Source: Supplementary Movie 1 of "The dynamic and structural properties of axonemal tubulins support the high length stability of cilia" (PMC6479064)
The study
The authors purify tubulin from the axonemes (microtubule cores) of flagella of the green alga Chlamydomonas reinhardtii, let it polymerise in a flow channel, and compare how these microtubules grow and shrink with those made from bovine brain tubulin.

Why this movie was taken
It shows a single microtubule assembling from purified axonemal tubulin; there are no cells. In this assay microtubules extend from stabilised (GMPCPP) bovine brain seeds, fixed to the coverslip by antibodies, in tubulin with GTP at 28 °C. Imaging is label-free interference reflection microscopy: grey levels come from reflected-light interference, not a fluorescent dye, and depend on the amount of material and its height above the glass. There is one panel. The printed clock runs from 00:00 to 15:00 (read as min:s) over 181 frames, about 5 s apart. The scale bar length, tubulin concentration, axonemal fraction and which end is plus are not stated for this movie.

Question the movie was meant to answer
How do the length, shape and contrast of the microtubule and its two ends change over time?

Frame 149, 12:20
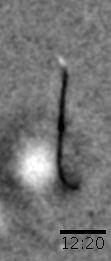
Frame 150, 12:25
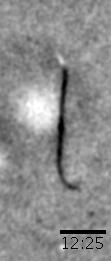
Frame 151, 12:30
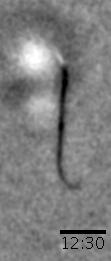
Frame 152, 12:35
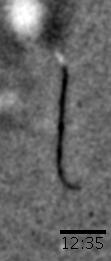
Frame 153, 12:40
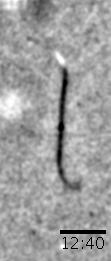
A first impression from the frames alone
A micrometre-scale hook straightens with almost no change in its own length. Seen: a smooth dark hook persists at 12:20-13:15, opens at 13:25-13:35, and is replaced by a nearly straight bright arm. Its path length stays about 0.8 scale bars and its far end moves only slightly. Estimate: the bend radius is roughly 0.35 scale bar, about 1 µm if the bar is 3 µm. Bending a closed tube with millimetre persistence length that far would cost hundreds of kT, so thermal bending and relaxation of an ordinary microtubule cannot explain it without strong pinning. Inference: curved protofilaments may have joined into a stiffer tube, or a pinned, strained tip was released.

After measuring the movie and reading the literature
Curved microtubule tip straightens and changes contrast
A curved, dim end of a growing algal microtubule opens into a nearly straight piece of about the same length within roughly 20 seconds; the paper already reports such straightening in this movie, but this piece also turns from dark to bright, probably because it lifts off the glass.

Two things must come first. Tube closure could not be tested here, and the sign proposed for it, smaller fluctuation after straightening, was not found: tip jitter was 0.57/0.93 px as a hook and 1.3/0.76 px afterwards. That test is weak, since a stiff arm should move by less than a pixel.

The shape change itself is real. From 12:40 to 13:15 the lower arm is a dark hook, 0.68 scale bar long and turning through about 117 degrees. It opens from 13:20, has lost over half its turn by 13:35, and from 13:45 is a nearly straight arm 0.76 bar long. Length is thus kept to about 10%, in this one event. The far end does move, by 0.3 bar, which corrects the first reader.

Straightening is the rule among the hooks I could follow: 4 of 4. Movie 11 straightens over minutes and darkens. Movie 7 does so by eye and stays dark. The upper end of this microtubule also straightens, though it carries a dark blob and lengthens abruptly first, so it does not support constant length. Sampled bovine frames show no hook.

The paper reports this. It cites this very movie for curved tips that darken as they straighten, and explains it by new protofilaments catching up with a curved sheet (Fig. 5). The nearest later work I opened, PMC12146719, gives a matching mechanism in models: larger protofilament clusters are straighter. The first reader's energy argument rules out thermal bending of a complete tube, but an intrinsically curved sheet pays no such cost.

What remains is narrow. Along most of its length, this arm turns white rather than dark; that is so in 1 of 4 events, with a short white end in a second. White probably means that it rose from the glass, but no calibration was found and the pixels are saturated. The hook also became continuously dark just when a large particle passed, although it was already curved beforehand, so adhesion to the glass and release from it is a serious rival, about one in three. Pure rotation out of plane is less likely because the chord grows by 9 pixels.

I conclude that the straightening is real and already in the source paper. Which cause acts in this arm, filling of the sheet or release from the glass, cannot be told from the movie. The contrast change is a footnote: brightness here mixes height with protofilament number.

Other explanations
1. Release of the hook or its tip from the glass as main cause (~33%). For: the hook was dark along its length; it became continuously dark as a particle passed, consistent with being brought down to the glass; opening coincides with loss of dark contrast; the tip moves 14 px. Against: no distinct speckle at the hook tip site before arrival (-0.025 to -0.036, frames 1-120); Movies 7 and 11 straighten while dark; hook already curved before it became dark. Not testable here.
2. Curve rotated out of the image plane (~10%). For: contrast changes with it, and a dark spot remains beyond the white part. Against: chord grows 9 px and apparent length does not fall.
3. Thermal bending of a complete microtubule (<2%): about 1,000 kT for 117 deg over ~2 µm at 1 mm persistence length (my estimate; assumes a 3 µm bar).
4. Shrinkage and regrowth (<2%): arm visible at each 5 s step, frames 160-166.
5. Repeated frames or drift: excluded. Particle interference: affects frames 148-153 but not the opening at 161-164.

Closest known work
PMC6479064 (source, opened): same movie, same straightening, same sheet-to-tube explanation. Left over: the whitening in one arm and an approximate length check in one event.
PMC12146719 (opened by passages): coarse-grained models and cryo-tomography; bent protofilaments form clusters that precede the straight lattice, and larger clusters are straighter. Same proposed mechanism, but not a micron-long hook followed live in the passages read.
PMC7387542 (opened by passages): curved protofilaments straighten thermally in models; in 1 µM paclitaxel ~5% of microtubules have long gently curved clusters. Drug-treated and static.
PMC11451753 (opened by passages): IRM of microtubules; no height calibration in those passages.
PMC4790857 (search listing only): pinning bends microtubules in cells; a lead for rival 1.

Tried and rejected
Minimum-cost path tracer ran into noise. First arc fit closed into loops. One run returned no output. The Movie 7 fit ran on to the neighbouring bead (length stuck at ~43 px, turn about -22 deg while the hook is plain by eye), so its numbers are discarded. Upper-arm lengths after about frame 136 sit at the fit limit and frame 150 followed a passing particle; only the turn trend is used. Protofilament number from white intensity: rejected, saturated. Fluctuation as a closure test: no drop found, and not sensitive enough.

